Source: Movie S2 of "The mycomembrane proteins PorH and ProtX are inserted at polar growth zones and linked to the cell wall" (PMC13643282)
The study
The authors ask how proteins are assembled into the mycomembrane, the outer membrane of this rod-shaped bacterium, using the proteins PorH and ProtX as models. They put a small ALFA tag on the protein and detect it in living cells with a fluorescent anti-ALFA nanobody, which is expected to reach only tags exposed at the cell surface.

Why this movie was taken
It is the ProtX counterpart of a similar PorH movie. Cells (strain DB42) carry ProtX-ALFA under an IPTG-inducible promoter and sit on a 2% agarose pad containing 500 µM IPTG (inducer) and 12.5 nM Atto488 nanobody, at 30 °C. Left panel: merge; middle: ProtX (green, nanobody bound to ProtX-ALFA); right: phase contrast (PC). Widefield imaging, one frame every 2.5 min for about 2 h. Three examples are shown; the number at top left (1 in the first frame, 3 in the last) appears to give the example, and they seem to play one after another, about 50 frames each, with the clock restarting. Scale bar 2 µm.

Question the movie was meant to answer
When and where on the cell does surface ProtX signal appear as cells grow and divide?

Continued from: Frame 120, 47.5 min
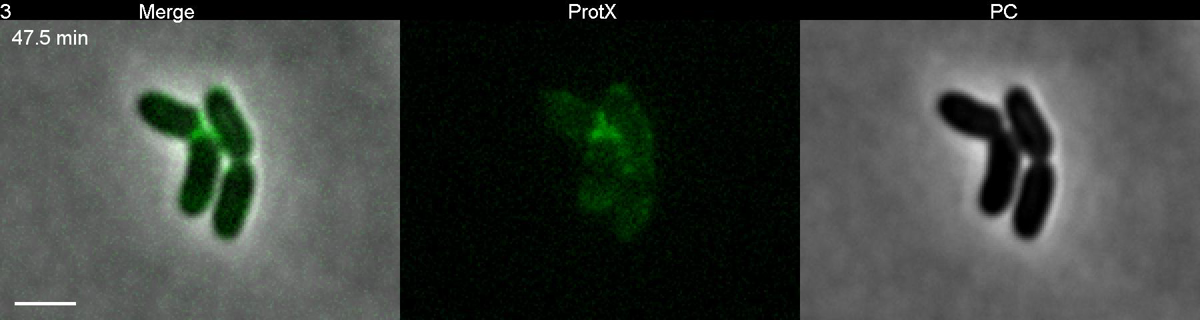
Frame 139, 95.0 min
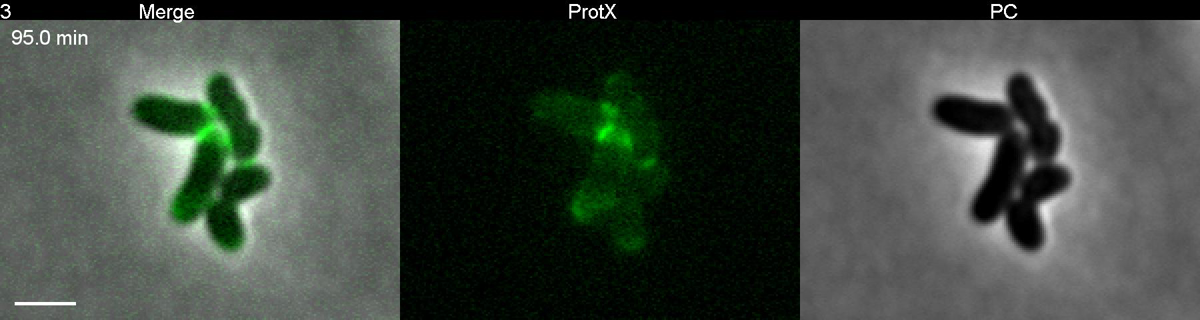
The earlier pair now completes a second round of division about 80–90 min after its own snap: the lower daughter V-snaps between 85 and 87.5 min, and the upper notches at 92.5 min and is bent by 95 min. Neither showed a midcell ProtX band, and the newest junctions lack a clear focus, consistent with the usual lag. The lower pair's tear probably faces its neighbour, with the hinge inside the bend.

The later pair has elongated roughly 15% without dividing. Its new-pole ProtX-ALFA persists, brightens and resolves into several foci, while its lower daughter gains a distinct old-pole cap. Growing old poles can therefore display ProtX, though its sister's stays dim.

The earlier pair's original junction keeps its weaker signal. When the lower daughter snaps and its inner half swings round, a focus shows within one frame on the opposite side of that junction, then strengthens modestly to 95 min. So sudden a shift points to rotation of pole surface that already carried ProtX, rather than new delivery. Crowding makes the focus's owner uncertain.

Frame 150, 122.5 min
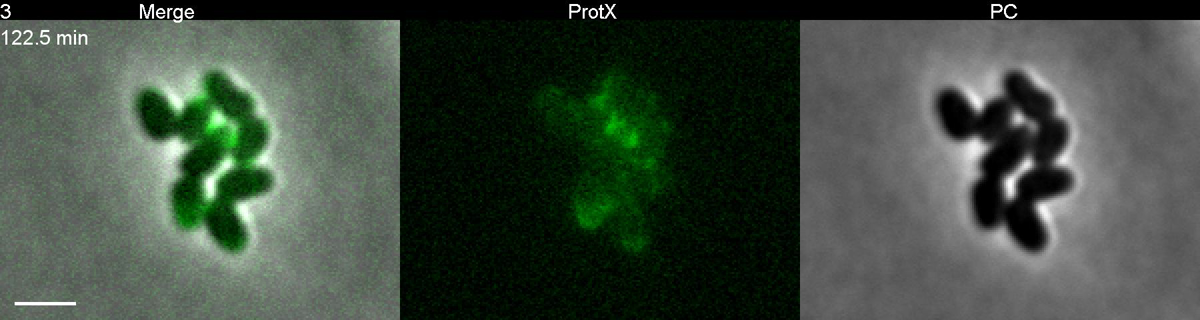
The later pair completes its second round of division, about 90 min after its own birth. Its lower cell V-snaps between 115 and 117.5 min and its upper cell between 117.5 and 120 min, so the original two rods have become eight cells. Neither showed a midcell ProtX band beforehand, and the two fresh junctions are still largely unlit, too early to test given the usual lag.

ProtX-ALFA instead stays at the poles made one generation earlier, so it passes mainly to the granddaughters that inherit them; the earlier pair's original junction keeps its dimmer focus too. The lower old-pole cap likewise goes to the outer granddaughter. As the upper inner granddaughter swings, signal remains on both sides of the former junction, supporting display on both poles. The foci look softer at the end, perhaps from rotation or focus.

The earlier pair's lower second-round junction still lacks a comparable focus about 35 min after snapping, despite longer induction; the upper one, about 30 min old, shows none either but lies close to the bright neighbouring foci. Division therefore probably determines where ProtX appears, while a low supply or poor surface delivery, persisting in this lineage, limits how much.

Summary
*C. glutamicum* rods build a septum that becomes two new poles when the daughters V-snap, while the mycomembrane must be extended over the growing surface. IPTG induces ProtX-ALFA, and the nanobody reports only tags that have reached the outside. All three examples start with a faint haze. By about 12.5 min (examples 1 and 2) or 20 min (example 3), weak ProtX patches or partial outlines appear on flanks and near some poles. Cells then snap without a bright midcell band beforehand, and signal usually starts at the new poles 5–10 min later: in example 1 after snaps at 37.5–40 and 60–62.5 min, in example 2 after 40–42.5 and 60–62.5 min, and in example 3 after 25–27.5 min. It keeps rising for 15–40 min, lies on the outer, torn side of the V, persists for tens of minutes and, in example 3, passes to the granddaughters inheriting those poles. Some old poles gain weaker caps. Example 3 grows from two cells to eight by 122.5 min, whereas example 2 stops at four.

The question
Surface ProtX appears mainly at new poles, shortly after daughters separate, with weaker, earlier display along flanks and at some old poles. The movie answers this partly. Location is clearest in well-separated pairs: example 1's isolated pair (45–100 min) and example 2 (47.5–122.5 min). Timing is less certain. ProtX could already lie in septal mycomembrane that snapping uncovers, be delivered afterwards, or be slow to bind nanobody at 12.5 nM. The long rise, and example 3's first pair, which snapped by 5 min and gained a dim focus only about 20 min later, favour delivery after separation without proving it. In the PorH counterpart movie, one waisted cell carries midcell signal for about 60 min before it visibly bends, so the assay can mark a division site before bending, although that cell may already have parted while straight. The species' S-layer is likewise missing from new poles during and shortly after the snap [PMC12337289]. In clusters, overlapping light hides which cell owns a focus.

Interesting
First, sisters can expose very different amounts of ProtX, and in example 2 the bias preceded the snap. Unequal expression, pole age or export could explain this. The difference is clear, its cause is not. A cytoplasmic reporter from the same promoter, plus tracked pole ages, would test it.

Second, new-pole signal stays put, for about 70 min in example 2. Tight nanobody binding or continued supply could preserve a pattern, but the study's companion movies favour slow spreading: bleached ProtX gaps stay dark for about 30 s while the mycomembrane label evens out, and over hours prelabelled ProtX stays on the old surface while newly grown poles remain dark. I am fairly confident of slow spreading. A pulse of one nanobody followed by a second dye would separate old from newly delivered ProtX at new poles.

Third, example 3's first lineage stays dim: its first junction focus is about half as bright as its neighbour's, and a second-round junction shows none about 35 min after snapping, despite longer induction. Low supply or poor surface delivery may be inherited, but this is one crowded lineage, so confidence is low. Many single-cell lineages with total ProtX measured after permeabilization would test it.

